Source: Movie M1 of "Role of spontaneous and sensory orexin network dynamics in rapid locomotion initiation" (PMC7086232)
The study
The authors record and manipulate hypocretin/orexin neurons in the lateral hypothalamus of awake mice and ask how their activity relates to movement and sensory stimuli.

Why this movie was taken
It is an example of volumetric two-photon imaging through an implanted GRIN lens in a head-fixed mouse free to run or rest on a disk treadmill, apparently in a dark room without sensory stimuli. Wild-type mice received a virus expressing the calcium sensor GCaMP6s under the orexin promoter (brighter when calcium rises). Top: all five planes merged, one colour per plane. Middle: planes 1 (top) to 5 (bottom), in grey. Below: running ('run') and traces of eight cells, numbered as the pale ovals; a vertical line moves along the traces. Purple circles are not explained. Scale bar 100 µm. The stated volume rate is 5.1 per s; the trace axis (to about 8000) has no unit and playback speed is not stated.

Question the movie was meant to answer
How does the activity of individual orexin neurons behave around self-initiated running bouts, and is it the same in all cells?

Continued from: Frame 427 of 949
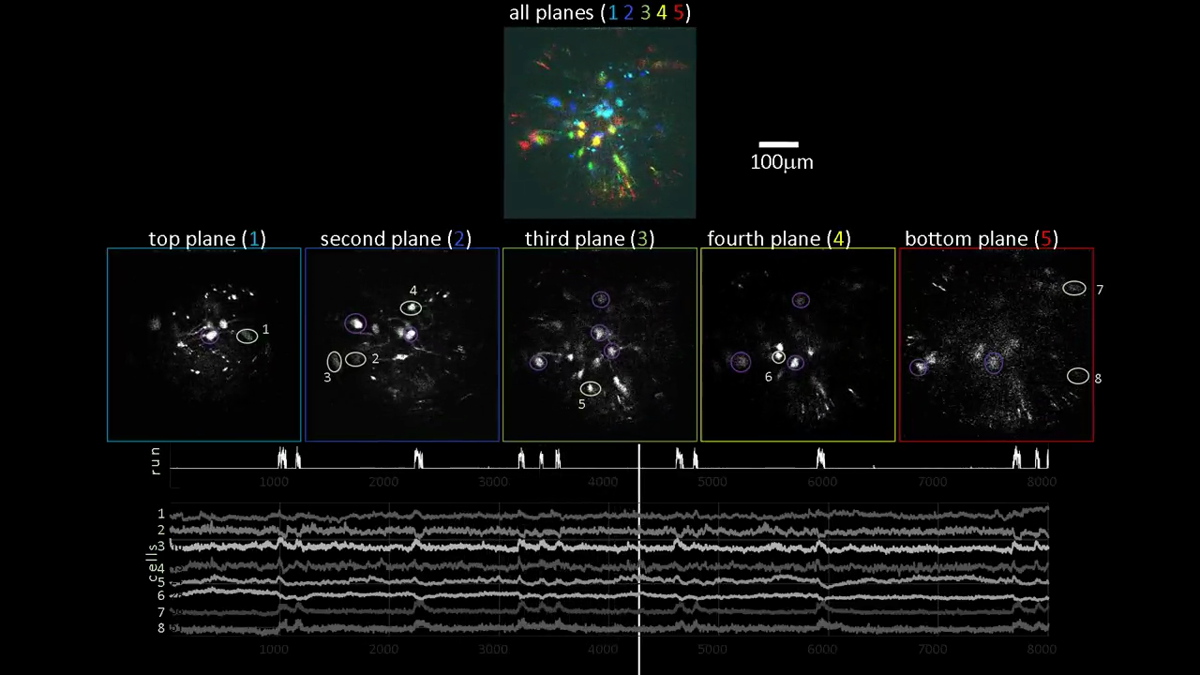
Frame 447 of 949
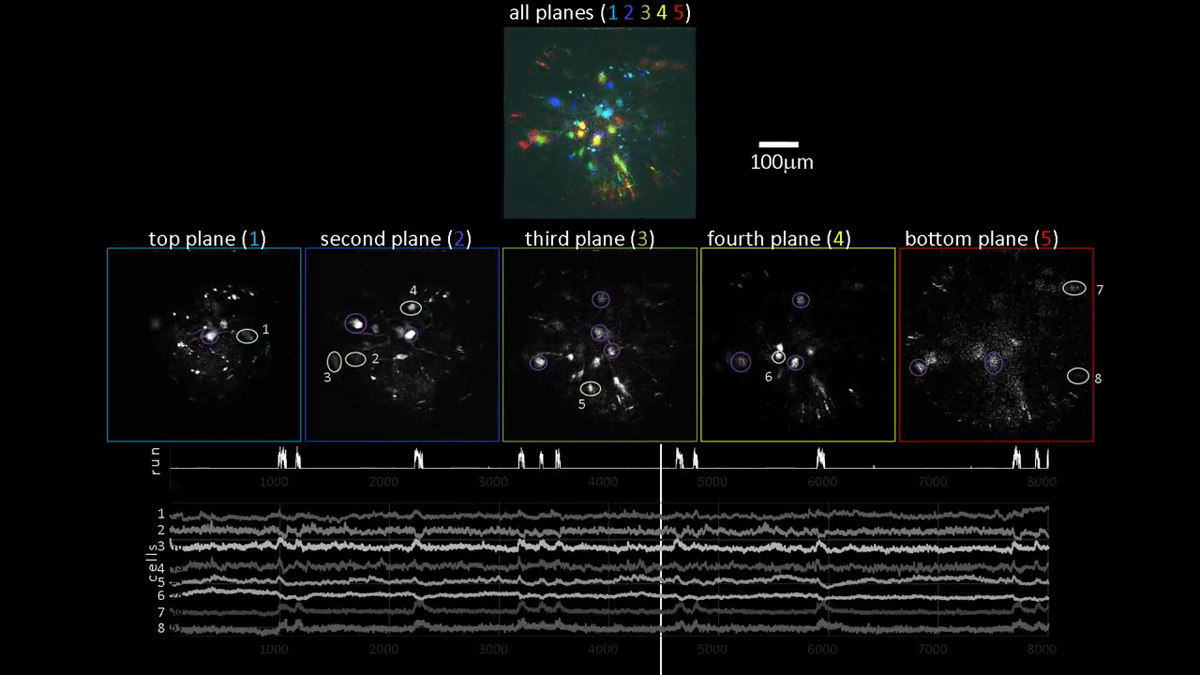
The mouse is still resting, and the late-rest activity of its orexin neurons is subsiding. The time line moves from about 4270 to 4470, roughly 40 s if the axis counts volumes, and stops short of the next run. Cell 4's soma dims early and then flickers without regaining its starting brightness, which fits a short burst of firing followed by calcium clearance.

Cells 5 and 6 ease down together from their shared rise, cell 5 keeping small fluctuations on top. Two somata in different planes rising and falling in step again point to a common slow input, such as a change in arousal, although a slow focus drift reaching both planes could mimic it. Their rise has passed without leading to a run.

Cells 7 and 8 remain near baseline. Activity in some orexin neurons during rest therefore does not recruit the run-activated cells, which supports separate inputs rather than one arousal signal driving all of them.

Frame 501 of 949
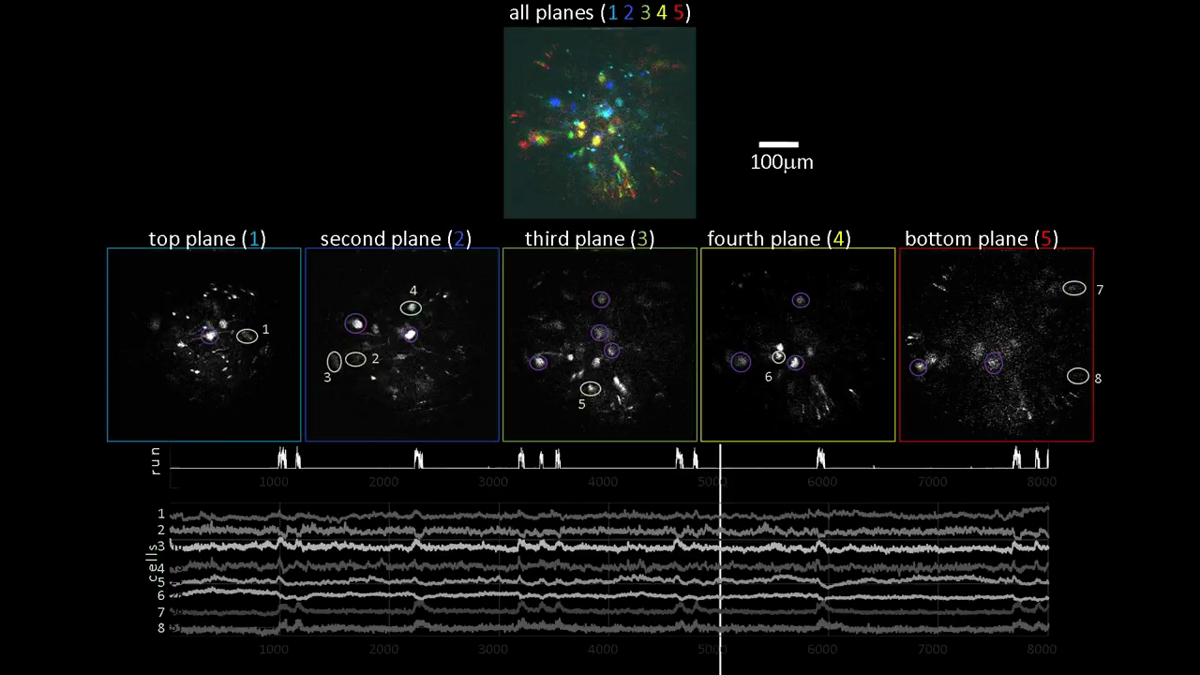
The mouse makes two more runs and then rests, and its orexin neurons repeat the divided response. Cells 3, 7 and 8 rise with the first run near 4600 to 4670 and sink in the pause. With the shorter second run near 4760 to 4800, cells 7 and 8 climb to about the same height again, but cell 3 rises much less. The run-activated cells therefore do not share one fixed response: 7 and 8 re-engage fully after about 18 s of pause, if the axis counts volumes, while the drive to cell 3 may adapt or scale with the run.

Cell 5 peaks briefly at each onset and drops after each run, as if a short excitation gives way to inhibition, and it is recovering by about 5010. Its raised activity came before the first run, but cells 7 and 8 stayed quiet until onset, so any role for it in preparing movement is a guess.

Cells 2 and 6 dip in both runs, more deeply in the first. Cell 2 recovers within seconds, and cell 6 has regained only part of its level.

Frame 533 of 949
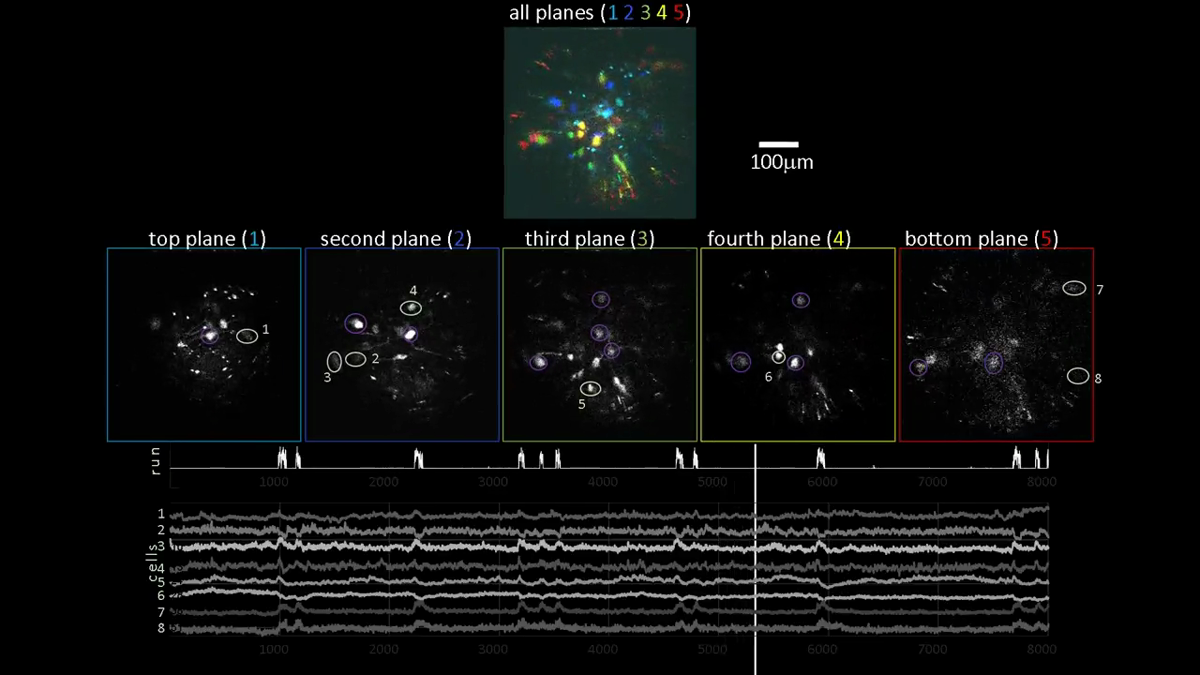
The mouse rests throughout, and its orexin neurons stay in the resting pattern. The time line moves from about 5010 to 5330 with running flat, about a minute if the axis counts volumes. Cell 5 has already regained its level; it sags slightly around 5160 and returns, a small fluctuation rather than a continuing recovery. Cell 6 instead creeps up through the interval, more slowly than GCaMP6s decay can explain, so its tonic firing is probably still returning as inhibition lifts or pacemaking builds up. The two cells therefore need not recover together.

Cells 7 and 8 remain near baseline with faint somata, which again ties their activation to running. Small brightness changes in unnumbered somata and processes of the second and third planes are no larger than their usual flicker and do not show a new pattern of firing.

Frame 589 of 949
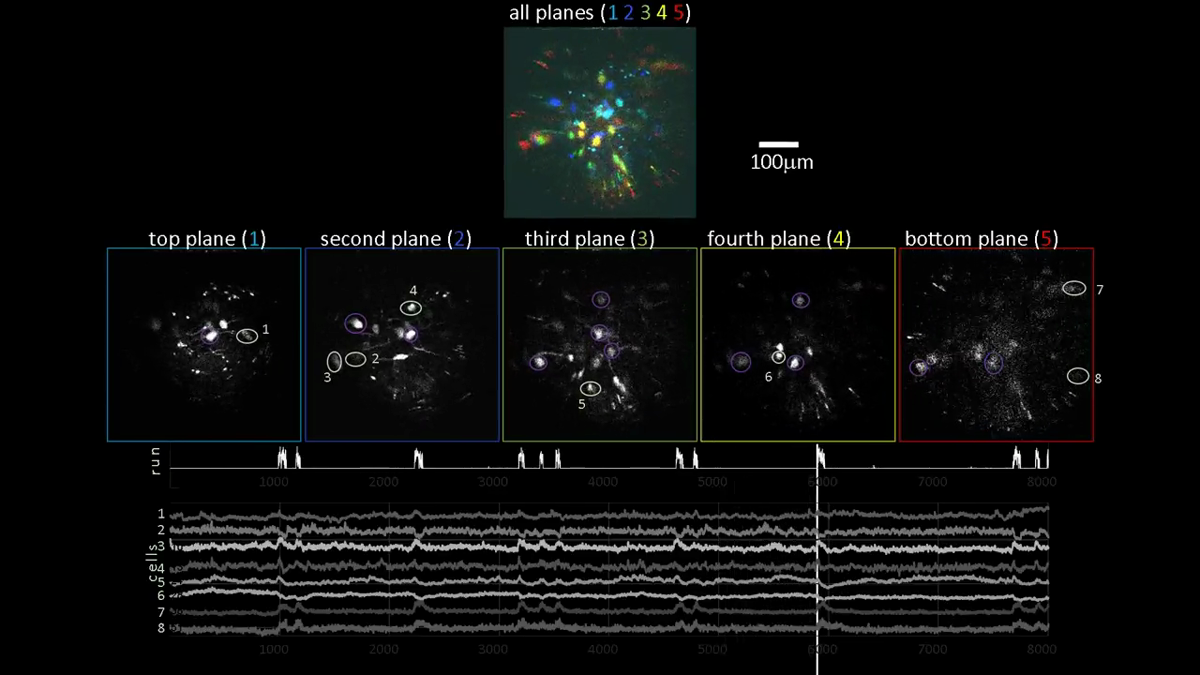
The mouse rests almost to the end, then starts another run, and its run-activated orexin neurons begin to switch on. As the time line reaches onset near 5880, the soma of cell 7 becomes clearer and cells 3 and 7 begin to rise in the traces, while cell 4 is bright. These cells thus respond again after a long quiet rest, as expected for a drive tied to starting movement, though this sampling cannot show whether calcium or running rises first. A circled soma in the third plane and structures in other planes brighten too, so more neurons may be recruited, or the brain may have shifted as the mouse moved.

During the rest, cell 5 makes a broad rise lasting nearly a minute, if the axis counts volumes, then eases well before the run, so its decline does not need movement; falling arousal-linked input or firing adaptation are guesses. Cell 2 rises briefly near 5420 and cell 3 shows a low hump near 5500, so cell 3 is not strictly silent between runs. None of this recruits 7 or 8. Cell 6 is only slightly higher, and any suppression has barely begun.

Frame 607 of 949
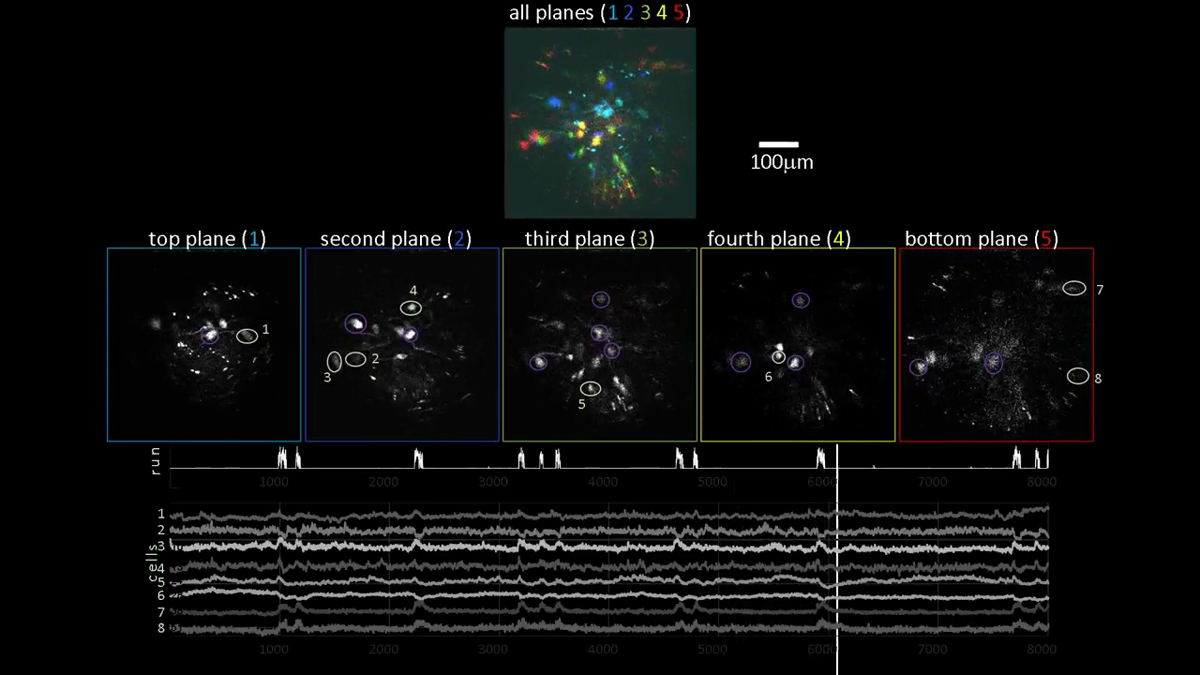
The mouse completes this run and returns to rest, and its orexin neurons go through the divided response again. Cells 3, 7 and 8 rise during the bout. Cell 3 is back down within about 5 s of its end, if the axis counts volumes, but cell 8 is still raised at about 6070, more than 20 s later. That is too long for GCaMP6s decay alone, so some firing in cell 8 probably outlasts the movement.

Cell 5 drops further than in any bout so far, reaches its low point just after the run and has only begun to recover; its soma is clearly dimmer. It gives almost no onset peak this time. The run therefore appears to deepen a decline that had already begun at rest, probably through added inhibition or lost excitation.

Cell 6 dips about as deeply as in the first bout, reaching its low near the end of the run, and regains part of its level within about 15 s. Cell 2 dips only while the mouse runs. Cell 4 fades from its onset brightness, fitting a brief burst.

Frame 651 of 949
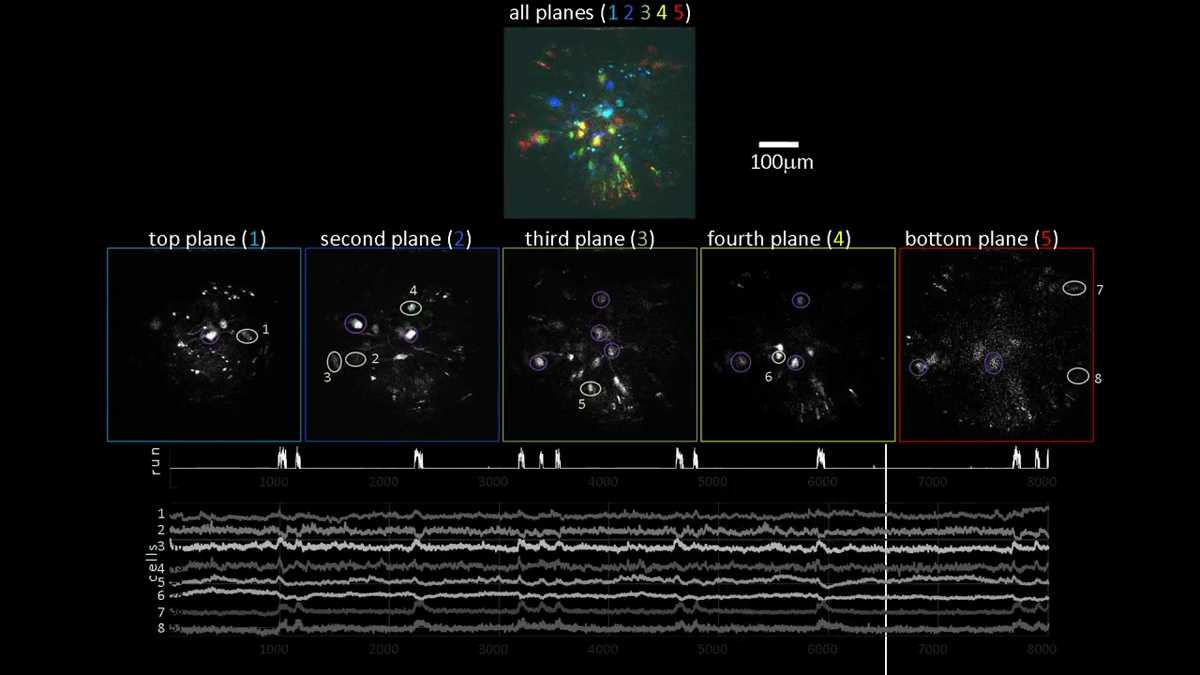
The mouse rests apart from one tiny blip on the run trace near 6420, and its orexin neurons recover from the last bout without a new shared response. The time line moves from about 6070 to 6510, roughly 85 s if the axis counts volumes. Cell 5 climbs smoothly out of its deep post-run low with a time constant near 40 s, far too slow for GCaMP6s kinetics alone, so tonic firing is probably returning as inhibition fades. Cell 6 regains only part of its dip and levels off below its height before the run.

Cell 8 stays raised until about 6130, more than half a minute after the run, then joins cell 7 at baseline, so an excitation can linger too. Neither responds to the blip. If that was a real twitch of the wheel, their drive probably needs sustained running, though a very brief burst could escape the sensor.

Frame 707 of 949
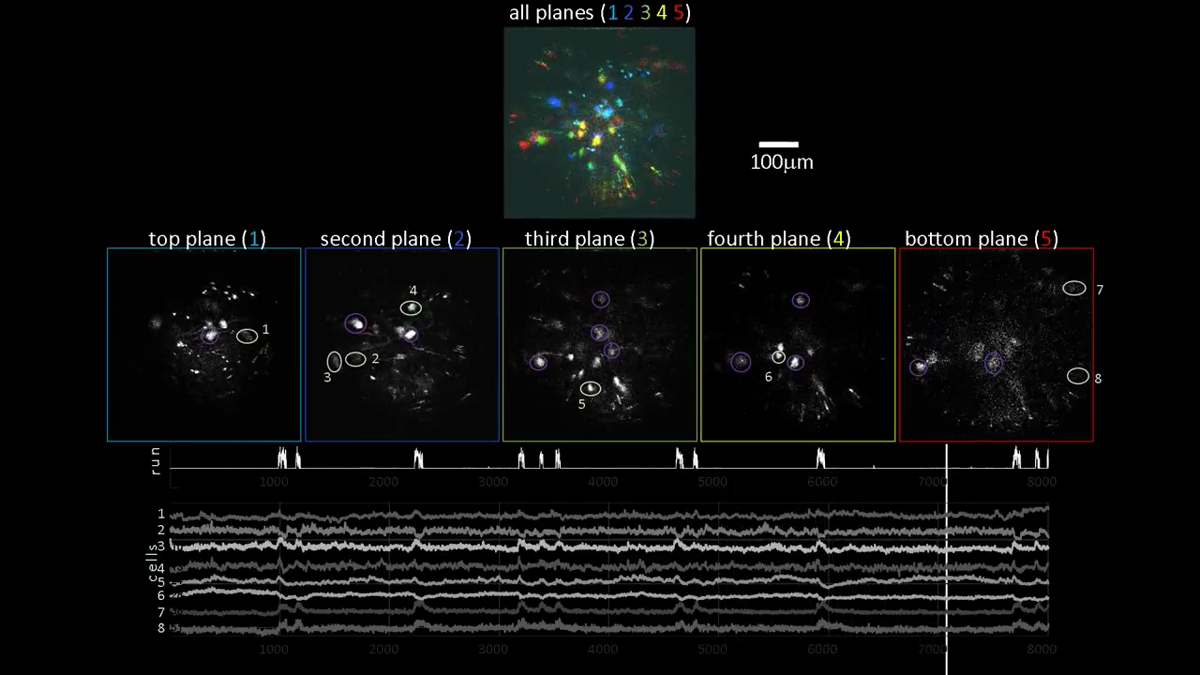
The mouse rests throughout, and its orexin neurons stay in the resting pattern as cell 5 rises further. The time line moves from about 6510 to 7070, nearly two minutes if the axis counts volumes. After a small sag, cell 5's calcium climbs until about 6850 and then levels off with small fluctuations, and its soma is brighter than before. It now stands above its level just before the last run, so this is more than recovery from suppression; a slow rise in tonic firing, set by arousal or synaptic input, is probable.

Cell 6 stays nearly flat and does not rise with it, so whatever input the two cells shared during an earlier rest is not coupling them now. Cells 7 and 8 remain at baseline with faint somata: as in earlier rests, activity in cell 5 does not recruit them.

The circled soma at the edge of the bottom plane flickers and is slightly brighter by the end. Its change is close to the normal variation of that dim plane, so it is weak evidence for altered firing.

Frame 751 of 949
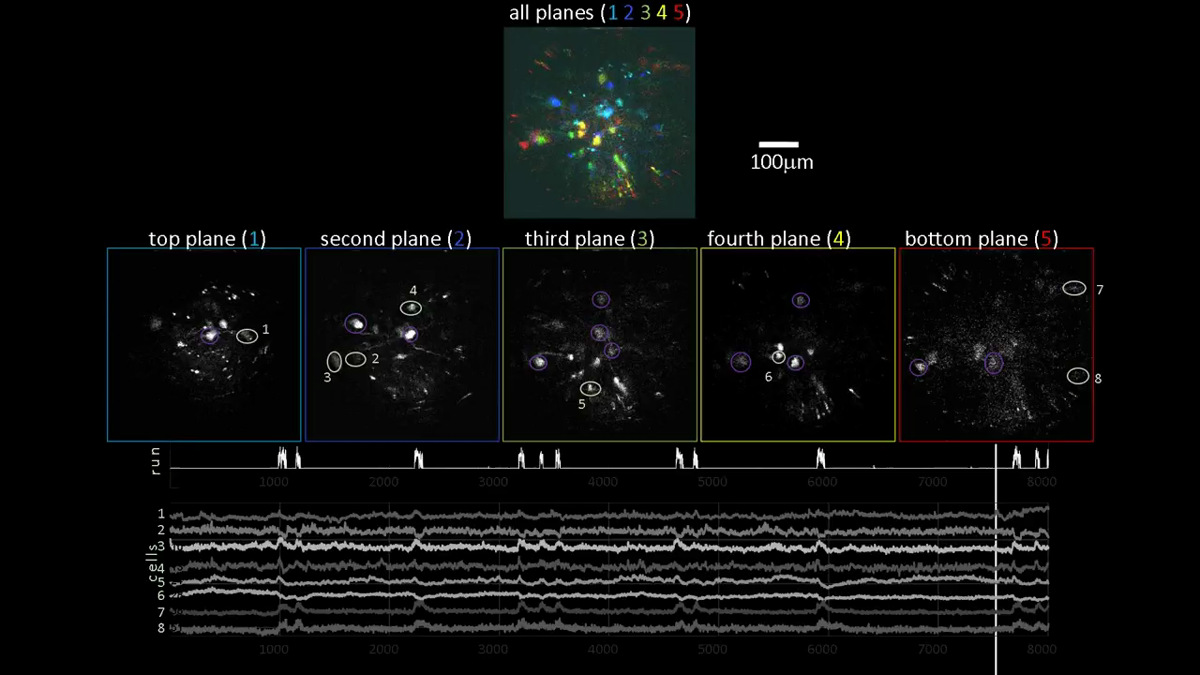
The mouse rests apart from a tiny blip on the run trace near 7310, and its orexin neurons keep the resting pattern with no shared burst. The time line moves from about 7070 to 7510, roughly 85 s if the axis counts volumes, stopping before the next run. Cells 7 and 8 stay near baseline even across the blip, as they did at the previous one, and cell 6 is almost flat, so tonic firing in 6 seems steady without movement.

Cell 5 holds its raised level until about 7300 and then falls over roughly half a minute, and its soma is dimmer now. It also declined at rest before the 5880 run, which supports slow changes in its firing that do not need sustained movement, perhaps from shifting arousal input or adaptation. It stayed raised before the 4600 run, however, so this is no reliable sign that a run is coming. Cell 4's soma is dimmer too, but it flickers at rest.

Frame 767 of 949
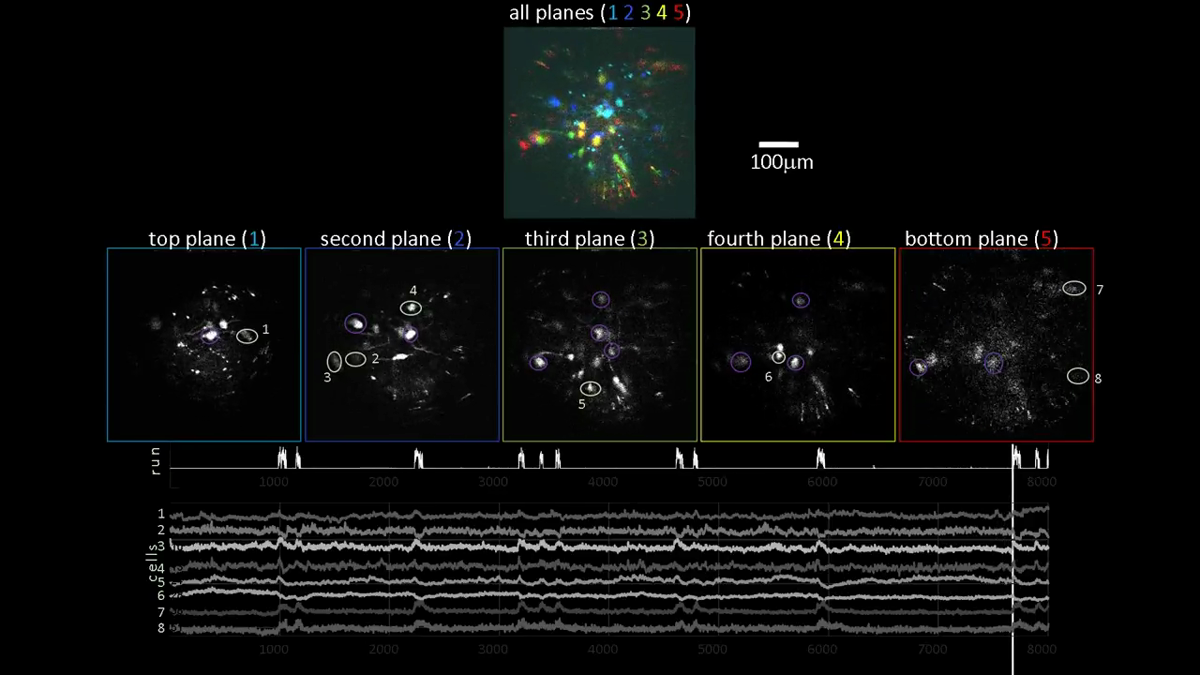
The mouse rests for most of this interval, about half a minute if the axis counts volumes, then begins a run as the time line reaches about 7670, catching its orexin neurons right at the switch. During the remaining rest cells 7 and 8 stay near baseline, while cell 1 peaks near 7530 and dips before the run, so it varies without movement.

The abrupt change comes only at onset: cell 4's soma brightens, as at several earlier starts, and cell 5's brightens too, which again fits a brief excitation tied to beginning to move. Soma 7 is already brighter than at any point in the preceding rests, so its drive arrives within a few seconds of the first movement; 8 is still within its resting range, and calcium must build up before GCaMP6s shows more. Cell 6 has not yet fallen, consistent with its low coming late in earlier bouts.

A bright structure and its process in the second plane also appear suddenly, and circled somata in the third plane brighten. Recruitment of more neurons is possible, but processes sharpening together suggest that brain movement at onset contributes, perhaps also to cell 4's peak.

